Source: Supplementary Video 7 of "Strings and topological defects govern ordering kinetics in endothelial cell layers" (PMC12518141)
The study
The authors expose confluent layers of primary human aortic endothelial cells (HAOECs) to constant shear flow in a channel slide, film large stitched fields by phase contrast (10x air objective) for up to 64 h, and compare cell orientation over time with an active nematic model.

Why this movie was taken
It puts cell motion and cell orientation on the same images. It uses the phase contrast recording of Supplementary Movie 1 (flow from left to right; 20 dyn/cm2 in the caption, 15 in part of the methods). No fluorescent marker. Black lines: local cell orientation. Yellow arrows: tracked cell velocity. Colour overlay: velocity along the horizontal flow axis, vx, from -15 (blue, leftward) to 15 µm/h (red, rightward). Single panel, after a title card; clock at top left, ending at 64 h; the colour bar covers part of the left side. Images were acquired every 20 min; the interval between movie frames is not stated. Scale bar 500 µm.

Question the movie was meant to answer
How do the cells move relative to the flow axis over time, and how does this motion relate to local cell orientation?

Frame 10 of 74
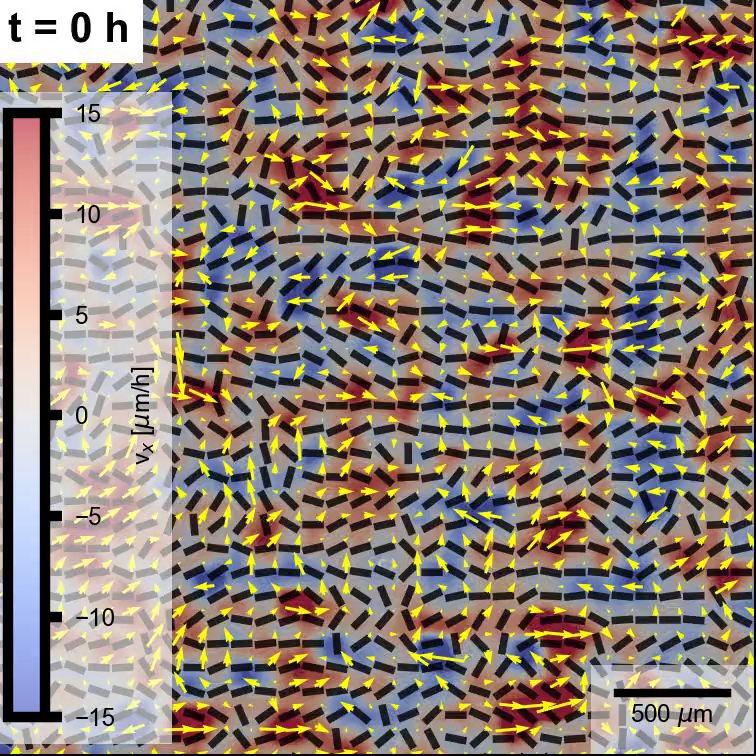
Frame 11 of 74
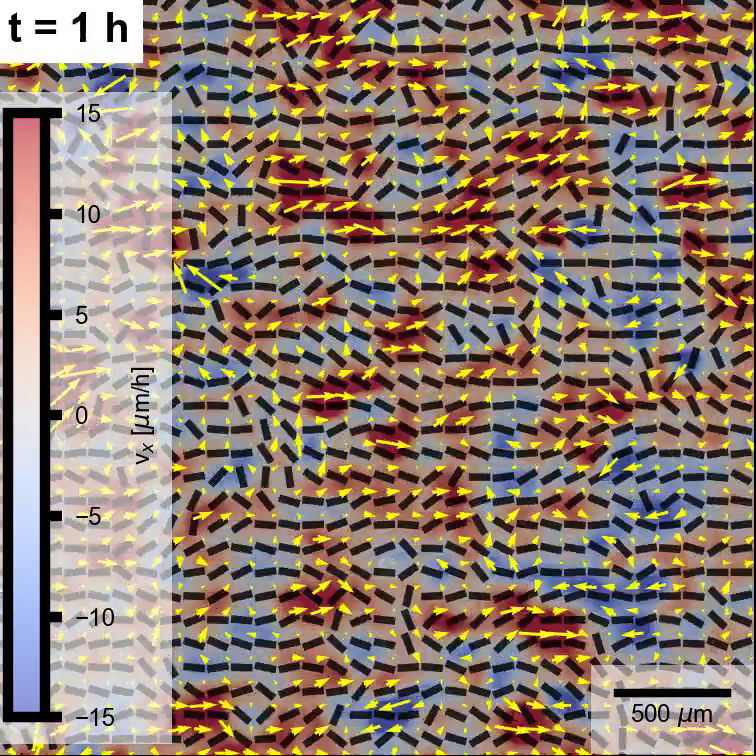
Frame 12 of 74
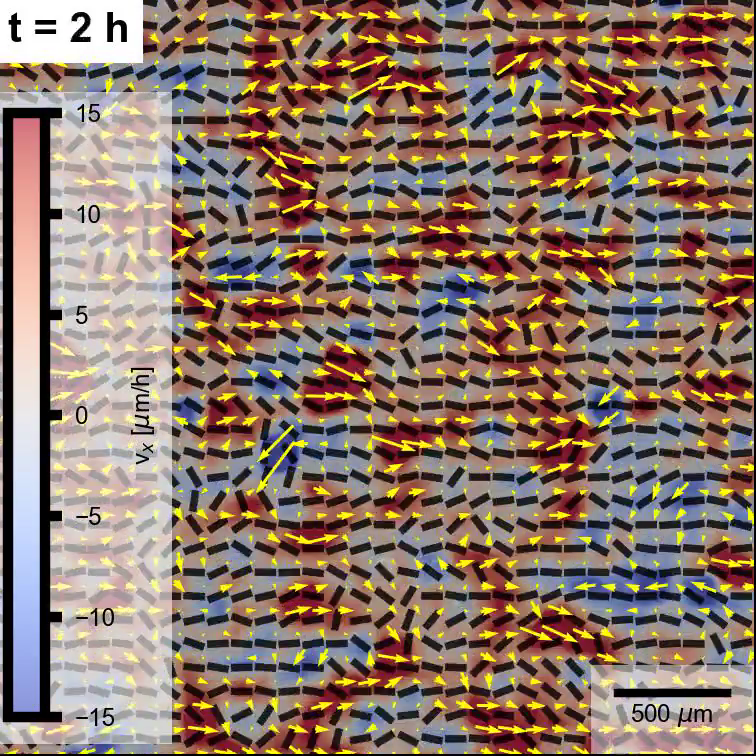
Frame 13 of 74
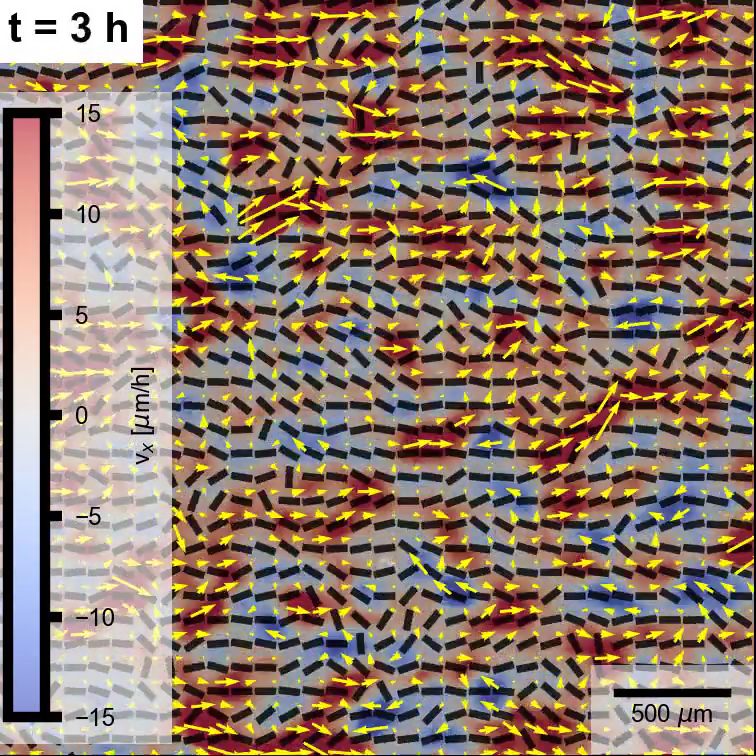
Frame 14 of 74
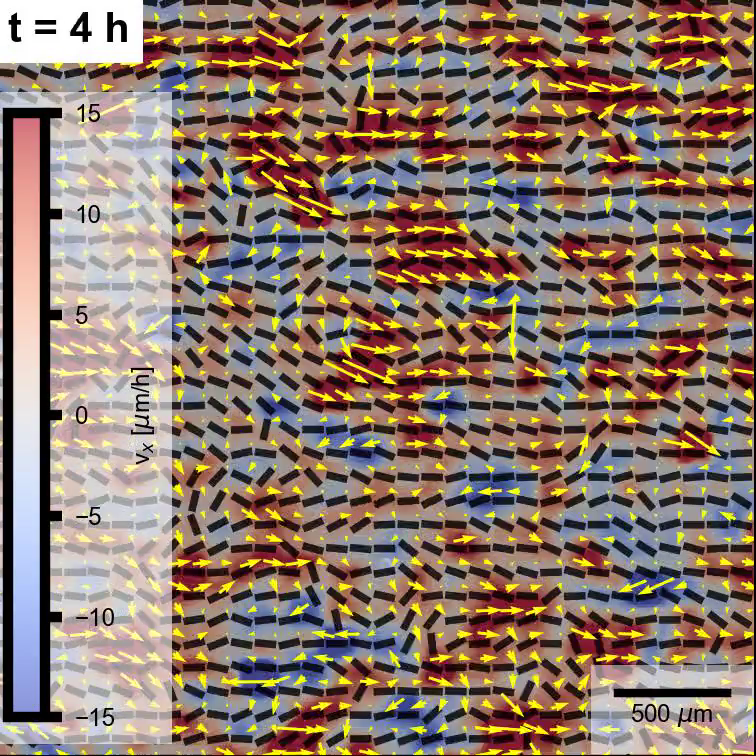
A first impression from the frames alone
Alignment under constant shear rises, collapses and then rises to its maximum. The frames show three phases. Cell axes within 30° of flow rise from about 60% (0 h) to 77% (7 h), fall to about 57% with steep axes back near 13% (25 h), then reach about 90% with almost no steep axes (64 h). A simple shear response would be expected to rise and saturate. Loss of order at nominally unchanged flow suggests a second, slower process opposing flow alignment for a time. By inference this could be active stress bending the ordered layer, a rise then fall in activity, a competing preferred oblique angle, or changes in density or medium. An early layer crossing an instability threshold and later dropping below it would explain both the collapse and the defect-free end state.

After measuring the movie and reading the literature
Cells under steady flow align, scatter, then realign
In this one recording, a sheet of human aortic cells under steady flow lines up within about 7 hours, partly loses that order by about 26 hours and is almost fully aligned by 64 hours, which is the main published result of the source paper.

The cause of this behaviour is not tested here: no movie shows an inhibitor, a no-flow control or a second experiment. What is seen is one layer that aligns, partly loses order and realigns.

Segmenting about 700 orientation bars per frame, the share of axes within 30° of flow rises from 0.64 to 0.81 by 6 h, falls to 0.60 near 26 h and ends at 0.97. Alignment drops in 22 of 23 spatial blocks and recovers in 23 of 23. The first reader's three phases are right, but steep axes at 25 h are 5%, not 13%, and 'collapse' is strong: order returns to about its starting level. The dip mixes a shared tilt (-9° to -16°) with lower mutual order (S 0.76 to 0.59); S falls in 18 of 23 blocks.

It is unlikely to be an artefact. The orientation colours of movie 2 and the raw phase-contrast inset of movie 1 give the same sequence, and defects fall, rise and vanish. Sharpness changes only after about 26 h. Drift could not be measured. All three movies are one recording.

The source paper reports exactly this. Its Results describe a disordering phase from 10±2 to 29±5 h, Fig. 1i plots order and defects, Fig. 3b and Extended Data Fig. 7b show coarsening halting, and Methods count six non-monotonic and three monotonic experiments of nine. The authors' explanation, active stress competing with the aligning flow, includes the reader's leading guess. A simulation without time-dependent parameters reproduces the dip, so a rise and fall in activity is not needed. Experimentally the support is a density comparison, and activity was not isolated.

Some measurements sit badly with a burst of activity. Motion along the flow axis is lower at 23-29 h than at 5-10 h in 23 of 23 blocks, and movie 6 has its minimum at 28 h. Cells also become rounder at about 10-20 h, so a time-dependent cell response stays a live rival. But the slowing does not explain the disorder locally: blocks that slow more do not lose more order (Spearman -0.07), and the raw inset keeps slowing while it realigns. The paper shows the slowing only as snapshots among figures viewed.

The closest other paper opened finds disorder after a switch in shear level, not under constant shear. The observation is real and is the headline of its own source, so it scores low.

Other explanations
1. Imaging or analysis artefact. FOR: inset sharpness rises after about 26 h; drift could not be measured in the wide view. AGAINST: three measurements agree; order starts to fall near 10 h, before sharpness rises; cells visibly reorient; no repeated frames (minimum difference 5.7). About 2%.
2. Undeclared flow, temperature or medium disturbance. FOR: no logs; shear given as 20 and 15 dyn/cm2; motion slows in every block, as a shared cause would do. AGAINST: smooth over about 16 h; reported in six experiments. Not tested. About 10%.
3. Time-dependent cell response (adhesion, shape, contractility). FOR: elongation pauses and cells become rounder at about 10-20 h; motion slows in 23 of 23 blocks. AGAINST: model reproduces the dip without it; rounding may follow defects. Not tested. About 23%, compatible with the main account.
4. Oblique preferred angle or chiral torque. FOR: shared tilt to about -17°. AGAINST: tilt alone does not lower S, which falls in 18 of 23 blocks; favoured sign is 4 versus 2 across experiments. About 5% as main cause, though it contributes.
5. Density change. Density rises slowly with no reversal matching the dip. Unlikely.

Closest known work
Nearest: PMC12518141 (source, opened): same recording, same curve, same explanation. Nothing is left as new in the finding as written. 
PMC9165505 (opened, passages): endothelial order parallel at 1.4 Pa or perpendicular at 8 Pa, stable under unaltered flow after 6-8 h; a sudden switch in shear gives a disordered intermediate state. Same: disordered intermediate, nematic model. Differs: shear was switched, not constant. It also reports traction and intercellular stress peaking during adaptation and relaxing once ordered. 
PMC3164210 (opened, passages): biphasic JNK2 activation (0.5 and 6 h, towards baseline by 24 h) needed for alignment; no loss of alignment in the passages read. 
PMC11459176 (abstract only): motility and friction give nematic order in a model layer without imposed flow.

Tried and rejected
First segmentation crashed, redone. Structure tensor on the downsampled wide view is noisy, with its minimum at about 28-30 h, later than the 26 h of the other measures. Phase correlation returned essentially zero shift, probably a fixed pattern; drift remains unmeasured. Mean rightward vx of movie 7 was not used because movie 6 has mean near zero. PIV before about 9 h has weak matches (median correlation 0.35-0.40), so its early speed is uncertain. The p values of time-series correlations are not meaningful because frames are autocorrelated. The test for a local link between slowing and loss of order came out negative across blocks.

